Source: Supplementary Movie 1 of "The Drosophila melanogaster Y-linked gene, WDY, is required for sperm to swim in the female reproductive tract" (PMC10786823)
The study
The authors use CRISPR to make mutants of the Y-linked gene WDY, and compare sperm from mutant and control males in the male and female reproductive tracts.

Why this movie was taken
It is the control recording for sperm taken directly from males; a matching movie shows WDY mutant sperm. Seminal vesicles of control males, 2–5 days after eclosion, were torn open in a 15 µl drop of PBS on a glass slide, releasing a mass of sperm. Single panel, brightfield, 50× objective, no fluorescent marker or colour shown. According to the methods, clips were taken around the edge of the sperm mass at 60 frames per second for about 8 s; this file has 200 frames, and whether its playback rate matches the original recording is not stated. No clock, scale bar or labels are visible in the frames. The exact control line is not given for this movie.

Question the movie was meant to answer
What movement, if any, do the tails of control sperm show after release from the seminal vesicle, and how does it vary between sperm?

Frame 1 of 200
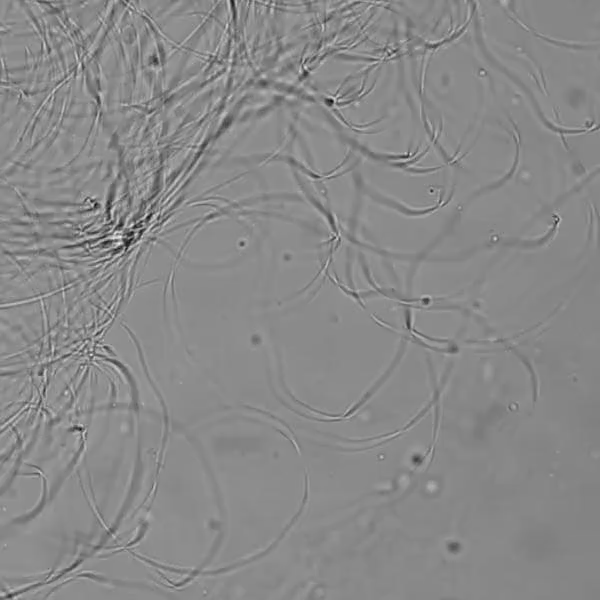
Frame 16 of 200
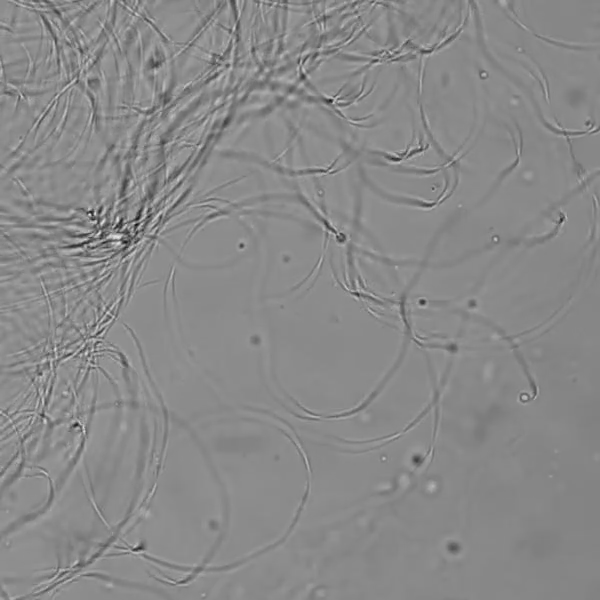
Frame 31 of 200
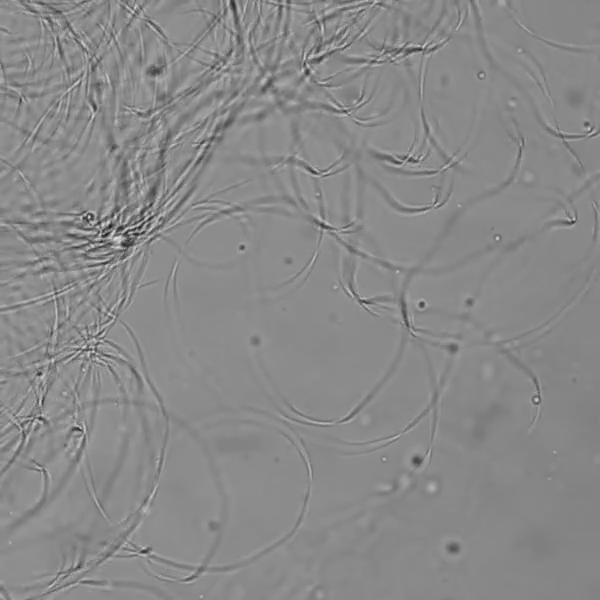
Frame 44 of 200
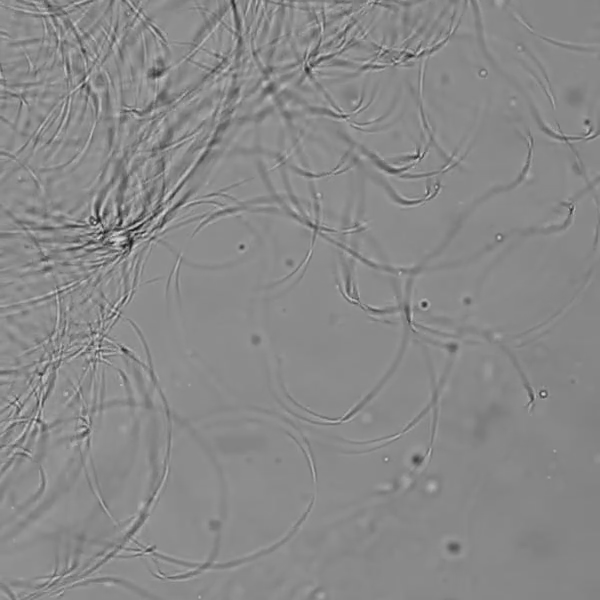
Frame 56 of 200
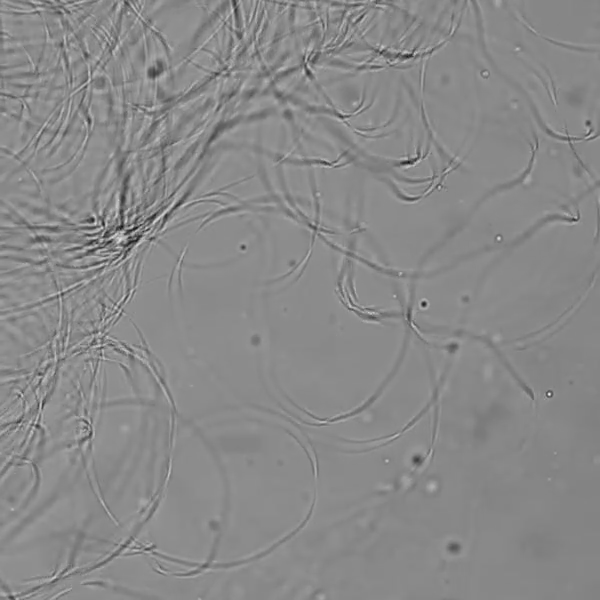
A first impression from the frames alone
The fast rhythm and the inward wave direction could be sampling artefacts if the file is a 25 frame/s version of the 60 frame/s recording. The methods give about 8 s at 60 frames/s, which is about 480 frames, but this file has 200. Two hundred frames over 8 s is exactly 25 frames/s, a common playback rate, so frames may have been dropped. A beat above 12.5 Hz would then be undersampled: 17-19 Hz would appear as one cycle per 3-4 frames, with the bend seeming to run backwards. That could turn an ordinary head-to-tip wave into the recorded inward wave, and make the fast tail's slight apparent slowing a real speeding-up. The notes give the 8 s alternative but not this consequence. If the file is instead 200 consecutive frames, the argument fails. For the hooked tail (6-10 frames per cycle), aliasing would need a real beat near 22 Hz or faster, which is less likely.

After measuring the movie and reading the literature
Sperm movie is not a frame-dropped copy
The worry that the fast, inward-running sperm-tail wave is an illusion from dropped frames is not supported: the frames are evenly spaced, and the beat rates best fit the paper's values if these are consecutive pictures at 60 per second, although no time stamps were available to prove that.

First, what could not be done: no timestamps or raw recordings were available, so I cannot prove that the 200 frames are consecutive. I can test whether frames were dropped unevenly.

Drosophila sperm tails protrude from a torn seminal vesicle and beat. One fast tail completes a beat in about 3.3 frames, its bends running from free end toward the mass (0.30 cycle/frame). The first reader asked whether this is an illusion: 8 s at 60 frames/s should give about 480 frames, the file has 200, and at 25 frames/s a 17.5 Hz outward wave would look like this. The arithmetic is sound.

Reducing 60 to 25 frames/s means skipping two or three source frames in a pattern repeating every five. A 17.5-18 Hz tail would then advance very unevenly. Fitting the wave in each frame without temporal smoothing, I found five-frame unevenness of 3.4 degrees, within chance; simulated dropped-frame waves gave 25-55 degrees. Pooling 11 tails in this movie, and 54, 10 and 12 in Movies 2-4, the shared two-three pattern had 0.16-0.17 of its predicted strength, inside chance in all four. Some results went the other way: 6 of 87 tails were individually significant (4.4 expected), all slow, where a beat's own second harmonic falls close to the same rhythm; Movie 3 reached p = 0.015 under one of two nulls and its positive control failed; Movie 2 had a whole-frame term at p = 0.016. The decisive evidence is therefore the one fast tail, supported by Movies 2 and 4, where deliberately dropped frames were detected.

Even decimation leaves no such mark. Here I relied on biology as a clock: 22 rhythmic patches in the WDY seminal-vesicle movie have a median of 0.10 cycle/frame, which is 6.0 Hz at 60 frames/s, the published mean of the fastest tails, but 2.5-3 Hz at 25-30. The control tail becomes 18 Hz, within the plotted range. This is indirect: clips vary, and a WDY uterus patch (15.3 Hz at 60) would fit better at a lower rate. Four of four brightfield movies share the 200-frame, 600x600 format, suggesting a standard excerpt.

The paper does not discuss sampling or wave direction. Undersampling is a known hazard (PMC9178357), and tail-first swimming of Drosophila sperm is established (PMC3098850), so an inward wave needs no artefact. Whether the protruding end is head or tip cannot be told.

Conclusion: the frame-count mismatch is real; uneven frame dropping is not supported; consecutive 60 frames/s images are likely but unproven. An ordinary answer.

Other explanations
1. Frames dropped from 60 to 25 frames/s (first reader). For: 200/8 s = 25; 17.5 Hz would show as 0.30 cycle/frame reversed; scattered slow-tail residuals (6 of 87). Against: fast tail has 3-5 deg of jitter where 25-55 is expected; pooled gain 0.16, not 1. About 2%.
2. Even halving to 30 frames/s plus trimming. For: invisible to my test; would place the WDY uterus patch at 7.7 Hz, near the published mean. Against: WDY seminal-vesicle median would be 3 Hz against 6; the fast tail would be 9.2 Hz (still inward) or 20.9 Hz aliased, near the top of the published range. About 8%, of which the aliased branch is a minority.
3. Genuine even 25 frames/s capture. For: even spacing. Against: Methods state 60 frames/s; the same rate mismatch. About 4%.
4. Frame blending. Against: tails stay sharp, judged by eye only. About 1%.
5. The protruding end is a head, so inward is head-to-tip. Anatomical, not a sampling matter; open, no head marker.

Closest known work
PMC9178357 (opened in part), the nearest: cilia movies down-sampled to 30-300 frames/s give wrong beat rates when sampled too slowly; it advises sampling at 3-4 times the beat. Same principle; differs in using cilia and, in the passages read, rate rather than wave direction. The fast tail, at 3.3 frames per cycle, sits at that margin. Nothing biological is left as new; what remains is only a check of this file.
PMC3098850 (opened in part): Drosophila sperm beat recorded at 50 Hz, 150 frames per area, around a released mass; 220 of 222 sperm in the female tract moved tail first. Same assay type; differs in not measuring wave direction in released seminal-vesicle sperm in the passages read.
PMC9915733 (opened in part): preprint of the same study; no movie frame rate found.
PMC9536576 (not opened; abstract opening only): tip-to-base waves in trypanosomes.

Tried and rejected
Two-component phase estimate: too noisy (R 0.23-0.34), replaced by a spatial-mode fit. Hooked-tail kymograph: failed. Original camera codec rhythm: only a 4-frame rhythm, probably re-encoding. Slow tails as individual witnesses: weak, because expected jitter at 0.10 cycle/frame is only about 7 deg and a non-sinusoidal beat leaves its own residual at twice the beat, 0.20 cycle/frame, exactly where the 5-frame pattern falls; hence the pooled shared-offset test. Brownian motion as a clock: not attempted, particle size and pixel scale unknown. Direction comparison between movies: inconclusive; one WDY uterus tail has a 7-frame wave running toward its visible bend, but which end is free is unclear.

